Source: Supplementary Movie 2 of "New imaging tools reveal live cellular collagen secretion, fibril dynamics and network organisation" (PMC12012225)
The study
The authors tag the type I collagen α2 chain with the fluorescent protein mNeonGreen (mNG-Col1α2) and use live microscopy to follow collagen inside cells, at secretion and in the extracellular matrix.

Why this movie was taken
It is part of the basic description of the tagged collagen in living, untreated HT1080 human fibrosarcoma cells, which do not make their own type I collagen. Cells were imaged about 24 h after transfection by Airyscan confocal microscopy. Green is mNG-Col1α2; the paper interprets the small green spots as collagen-containing carriers. The coloured lines are not fluorescence: they are paths drawn by the TrackMate tracking software. Single panel, one frame every 206 ms, 160 frames (about 33 s). No scale bar or clock is visible in the frames supplied.

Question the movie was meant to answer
Do the collagen-containing spots move, and if so along what paths, in which directions and how fast?

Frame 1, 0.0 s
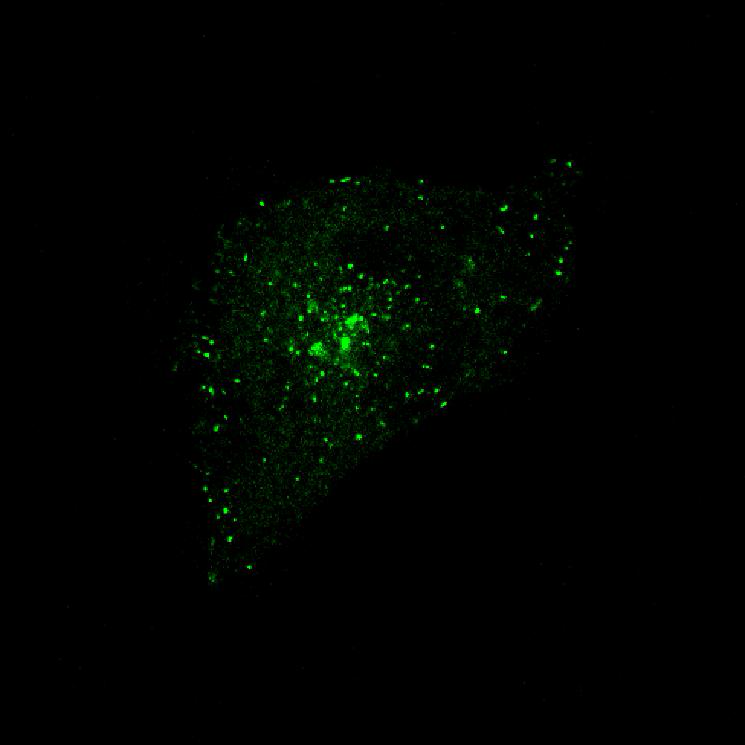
This HT1080 fibrosarcoma cell makes no type I collagen of its own, so mNG-Col1α2 reports an introduced chain passing through the cell's existing secretory pathway. In collagen-producing cells, procollagen chains enter the ER, fold into trimers there, pass through the Golgi and leave in carriers. Post-Golgi carriers generally travel on microtubules, kinesins driving them mostly outward and dynein inward, before fusing with the plasma membrane. Without an α1 partner, α2 chains do not form stable homotrimers (PMC6181919), so a moving spot need not hold normal triple-helical procollagen.

The pathway already looks loaded along its length. mNG-Col1α2 is concentrated in a few irregular central patches, probably Golgi or neighbouring compartments, with many small spots crowded around them. A faint haze through the cytoplasm could be ER-held collagen, partly mixed with background, and it thins beside the central patches where the nucleus may lie. Separate spots also sit along the cell margins and in the tapered corners, so some carriers have probably reached the periphery, although endosomes or lysosomes carrying the tag would look similar.

One frame gives position but not motion. Tracking every 206 ms will test which spots run directionally, which jiggle in place, and whether traffic is outward, inward or both.

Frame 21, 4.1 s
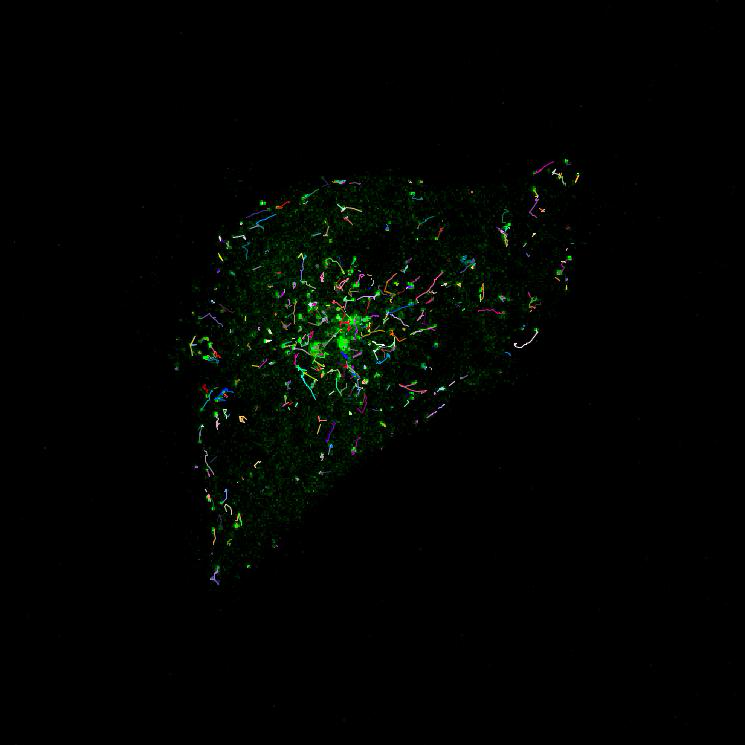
The tagged compartments are moving within seconds, in both outward and inward directions, so mNG-Col1α2 is in active traffic rather than simply parked. Right of the central patches, one spot's path lengthens outward in a nearly straight line; another, near the far margin, curves and then runs toward the edge. Just below the patches, a path instead appears to lengthen inward over about two seconds. Such persistent runs are hard to explain by diffusion and probably reflect kinesin- and dynein-driven movement along microtubules. Other spots leave only short, zigzag paths, as expected if they are tethered, diffusing locally or switching between opposing motors.

At the cell margins, several paths follow the edge, probably along microtubules that bend with the cortex, so reaching the periphery need not mean immediate fusion. The central patches stay put, consistent with Golgi. Finished tracks remain drawn, so their growing number does not show rising traffic, and crowded central spots may be mislinked.

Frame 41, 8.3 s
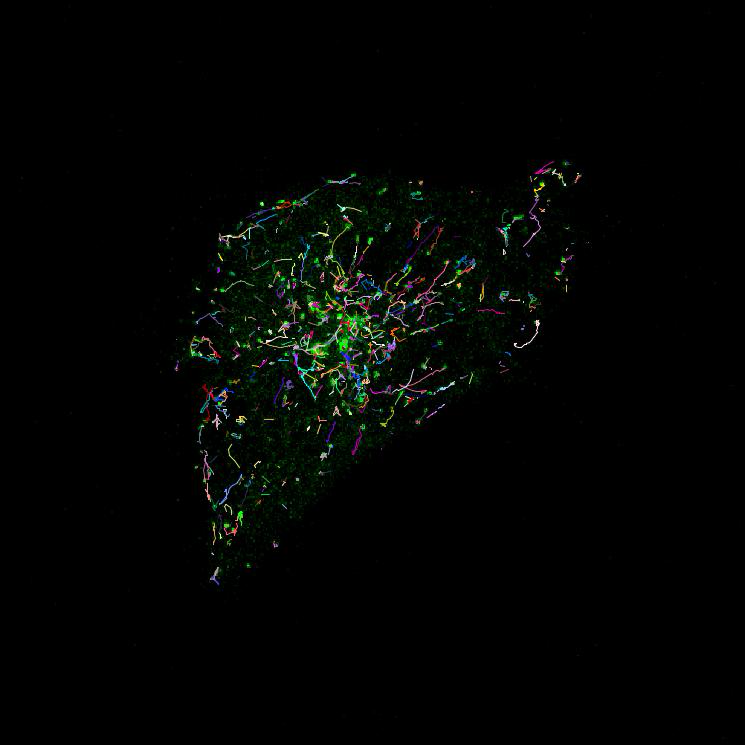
Outbound runs now stand out around the central patches, as expected if carriers leave a Golgi-centred hub on microtubules radiating from it. Above the patches, one mNG-Col1α2 spot rounds a bend and then travels steadily toward the upper margin over about four seconds. A neighbour makes a shorter outward run beside it, while a spot right of the patches keeps extending its nearly straight course. Such persistence strengthens the case for kinesin-driven transport, although the microtubules themselves are unlabelled.

Along the upper-left margin, separate paths now join almost end to end, so different carriers probably use the same cortical microtubule or bundle. Near the far right margin, another carrier turns back inward, so traffic there is not purely delivery. Many spots still only jitter. Some paths cross the dim area right of the patches, which weakens its reading as nucleus unless those carriers pass above or below it.

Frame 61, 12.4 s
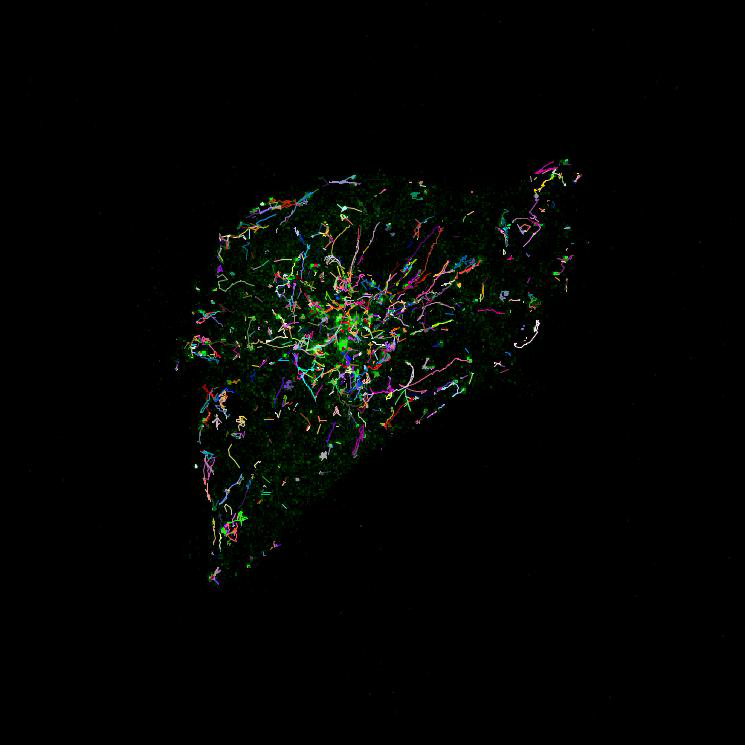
Carriers use the same line in opposite directions, so the routes near the hub are already two-way. Above the central patches, two mNG-Col1α2 spots run side by side toward the upper margin, reaching the ends of their paths at about 10 and 11 s. From about 10.5 s, a compact spot runs back to the hub along the left of these two lines at roughly 2.3 µm/s, passing another carrier on its way out. Kinesin and dynein probably move different carriers along one microtubule or a tight bundle. The inbound spot appears where the first outbound one vanished about half a second earlier, so that carrier may simply have reversed. The right-hand spot also disappears at its path's end; loss of focus or fusion could explain that.

Right of the patches, the carrier that ran outward earlier waits about 3 s at the tip of its path, then retraces nearly 2 µm inward. This is one carrier reversing, probably as dynein overcomes kinesin. Below and to the right, another carrier continues outward. Near the left margin, a carrier turns along the edge, and one at the lower right margin hooks sharply, as expected on microtubules that bend near the cortex. Other spots jitter, and the patches hold position.

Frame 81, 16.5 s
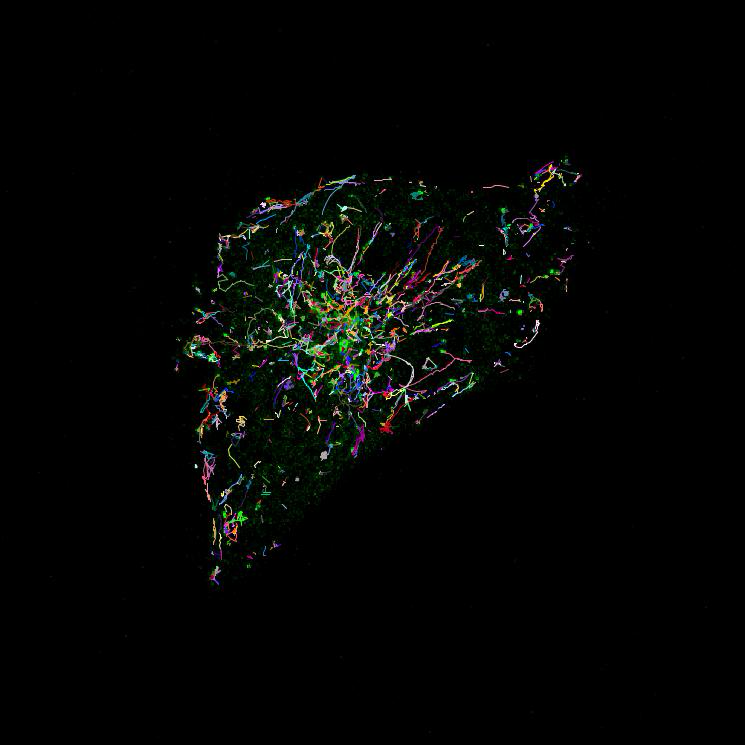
Inward traffic recurs on the radial routes, so return movement is a regular part of transport around the hub. Above the patches, an mNG-Col1α2 spot first seen about 1 µm beyond the tip of an earlier outward path moves back toward the hub along nearly the same line, covering about 4 µm in 3.5 s. Its route suggests dynein pulling along the microtubule, or bundle, that probably served the outward carrier. It may even be that carrier returning after leaving focus, so its disappearance about 2 s earlier need not mean fusion.

Two other carriers swing round toward the centre in smooth arcs, as expected on curved microtubules: one left of the patches, and one below and to the right that resumes after a pause of about 2 s. Another runs inward from the upper margin. These inbound spots could be secretory carriers reversing or tagged endosomes; the collagen label alone cannot tell. The central patches hold position, and many peripheral spots still only jitter.

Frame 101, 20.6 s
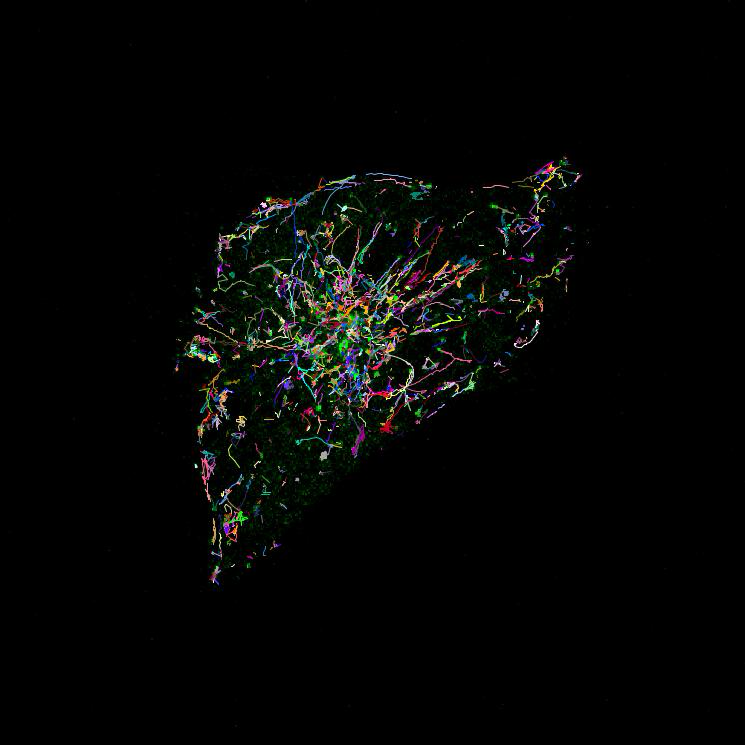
The carriers are now running from the hub to the cortex, along the cortex and back again, so peripheral traffic looks linked to the radial routes. Up and left of the central patches, a single mNG-Col1α2 carrier advances almost straight outward at about 0.8 µm/s and by about 20 s reaches the edge-following paths, where it pauses. That meeting is where a carrier could pass from a radial microtubule to a cortical one, although no such switch is seen here.

Farther along the upper margin, another spot travels sideways in a smooth curve for several seconds, supporting cortical guidance over immediate fusion. Below the patches, one carrier runs sideways around the hub and then mostly stops, so not every track radiates from it. Near the upper right corner, a bright spot shuttles: it moves outward by about 1 µm at about 18.5 s, then heads inward by about 2 µm from about 19.4 s. Such a back-and-forth is expected when kinesin and dynein compete on one carrier, which could be secretory or a tagged endosome. The central patches remain in place while many spots only jitter.

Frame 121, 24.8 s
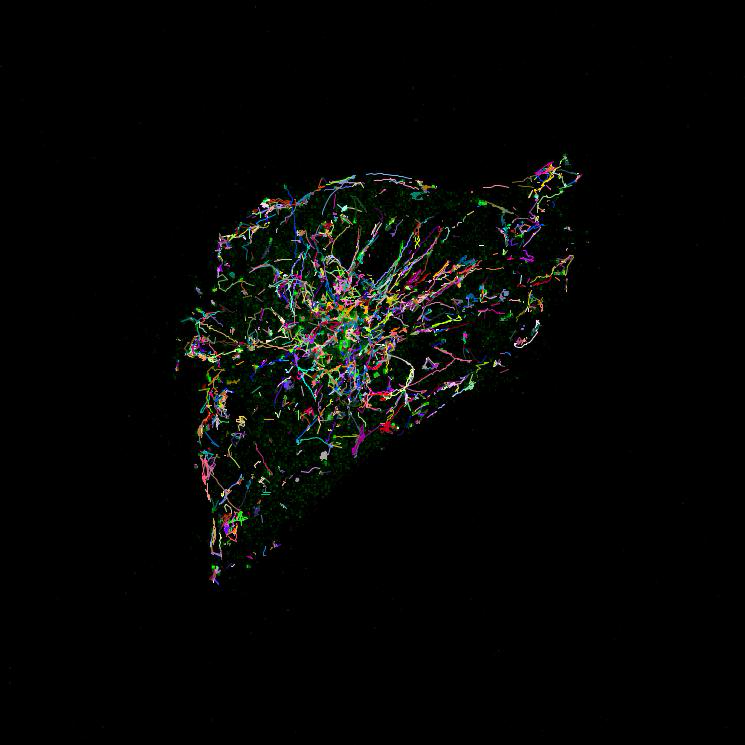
The cell's transport here is stop-and-go: carriers pause, slip back and then resume on the same line. Near the upper right corner, the inbound mNG-Col1α2 spot from the last interval slips back outward by about 1 µm, holds for about a second, then from about 23.7 s runs inward nearly 2 µm in one second. That suggests a carrier that stays attached while opposing motors take turns, so jitter need not mean a spot has left its microtubule.

Up and left of the hub, the outbound carrier that had paused at the junction of radial and edge-following routes moves on after about 1.4 s. It crosses the cortical route rather than turning along it, reaches the outermost margin by about 23 s and parks there. The parking could be tethering or docking at the plasma membrane; the label does not show which.

Above and to the right of the patches, new paths lengthen beside older ones, probably because several carriers share a microtubule bundle. Below the hub, a carrier sets off at about 22 s on a straight course to the left, skirting the hub. The central patches stay put, and no fusion or release can be identified.

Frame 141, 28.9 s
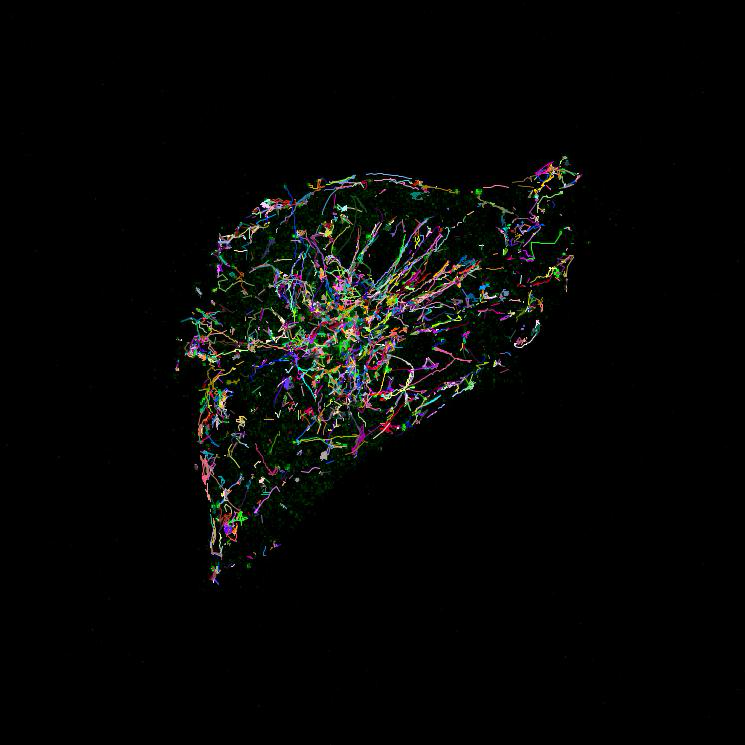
Carriers in this cell can switch quickly from local jitter to a long run, and these runs go outward, inward and sideways at the same time. Near the far right margin, an mNG-Col1α2 spot heads toward the edge from about 26.4 s at a little over 1 µm/s and begins to bend along it by about 28.5 s. It can be followed from frame to frame, so this is real fast transport, probably by kinesin; only the abrupt first step of its path may be a mislink. Below and to the right of the hub, one carrier moves outward until about 28 s. Over the same seconds, another that had jittered in place for at least 7 s runs inward almost 5 µm in about 3 s, as expected if opposing motors become unbalanced.

The carrier below the hub keeps moving leftward at about 0.9 µm/s, skirting the hub. The previously inbound spot near the upper right corner has turned toward the upper margin. That change fits a reversing carrier, but does not exclude an endosome. A cortical path approaches it from the left, and no fusion is visible.

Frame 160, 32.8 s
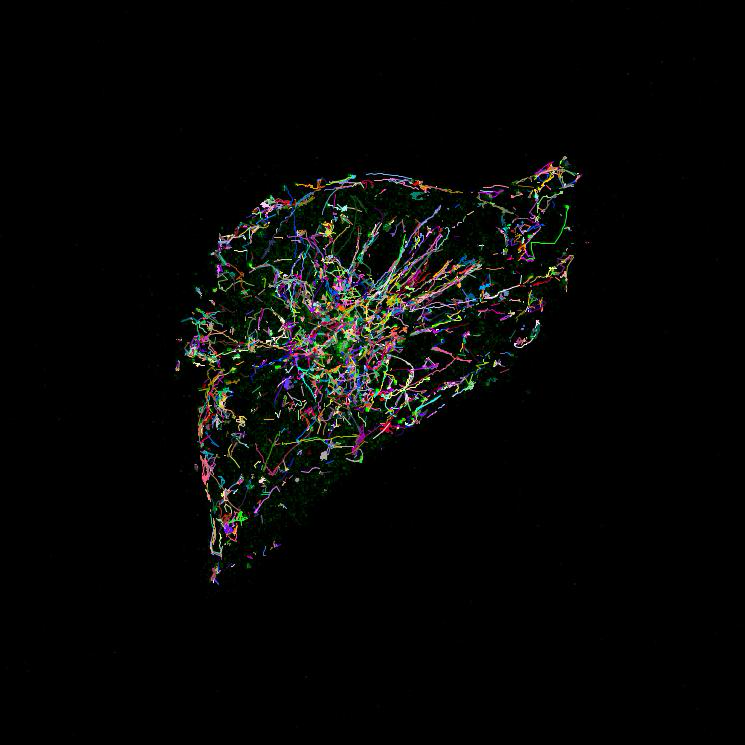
Carriers reaching the cell's edge are steered along it and may then park there. Near the far right margin, the mNG-Col1α2 spot that had run outward follows the edge until about 31 s and then stays in place for the last 2 s. The bend suggests a motor following, or switching to, a cortical microtubule, and the stop could be tethering before fusion. The carrier that crossed the cortical route up and left has been parked at the margin for almost 10 s, so arrival is not followed at once by release. At the lower margin, another carrier makes a tight hook, while the one skirting the hub advances a little farther left and then fades from view, by loss of focus or another cause.

Near the upper right, the bright spot that had turned toward the margin dims for about a second and brightens again as it moves along the edge toward the corner. It probably left focus briefly rather than fused.

Over the whole movie, radial paths carry traffic both ways and join cortical routes around a stationary central hub, probably Golgi. Outward runs outnumber inward ones by about 1.7 to 1, typically at 0.7 µm/s. The paths alone cannot separate secretory carriers from tagged endosomes.

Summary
This HT1080 cell moves mNG-Col1α2 through a two-way transport network centred on a stationary hub, probably Golgi. At 0 s the hub, many small spots and the margins already hold tagged chain, so the pathway was loaded before imaging. By 4–8 s carriers run outward along nearly straight or gently bent paths while others move inward. At about 10.5 s one spot runs back to the hub along an outward line and passes an outbound carrier, and another retraces its own path, so the routes carry traffic both ways. From 20 to 23 s one carrier pauses where radial and edge-following paths meet, crosses, and parks at the outermost margin for the rest of the movie. By 31 s a carrier that ran outward has followed the far right margin and stopped. About two-thirds of tracked spots stay within 1 µm. Microtubules, with kinesins and dynein, best explain the runs; neither is labelled here, but in the study's companion movies carriers stay nearly stationary after colchicine. No fusion or collagen release is identifiable. Finished tracks remain drawn, so the denser web shows accumulated routes, not rising traffic.

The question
Yes, the spots move. Radial routes fan out from the hub by 8.3 s, return traffic is evident by 10–13 s, and edge-following routes line much of the margin by 24.8–32.8 s. Speed needs a scale, which the untracked recording of the same cell supplies. There, directed runs of at least 1.5 µm number 139 outward, 82 inward and 77 sideways, so traffic is mostly but not only outward. Typical runs last 2.5–4 s, cover 2–3 µm and average about 0.7 µm/s, with similar speeds out and in; the longest covers about 10 µm and fast stretches exceed 2 µm/s. These counts depend on the cut-offs, although the outward excess does not, and crowded central spots may be mislinked.

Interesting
First, long radial runs concentrate above and to the right of the hub, about two to three times as dense per cell area as to the left and below. The cell may have a polarised microtubule array favouring one side. Confidence is moderate, because cell thickness and focus also affect track length. Imaging labelled microtubules and the nucleus in three dimensions would test this.

Second, carriers reaching the margin often follow it or park for seconds instead of disappearing. Cortical microtubules may distribute them toward particular release sites; in other cells secretion concentrates at hotspots beside focal adhesions (PMC6605799). The edge-following and parking are fairly certain; their function is a guess. Total internal reflection imaging with a pH-sensitive collagen tag, a focal adhesion marker and exocyst depletion could locate fusion and test its control.

Third, spots move inward and reverse, possibly because unpaired α2 chains, lacking α1, enter endosomes or lysosomes, or because secretory carriers reverse through competing motors. One carrier visibly retraces its own path, so reversal is real; the carriers' identity is not settled. Co-imaging Rab6, Rab7 and LAMP1, co-expressing α1, and inhibiting dynein would separate these possibilities.

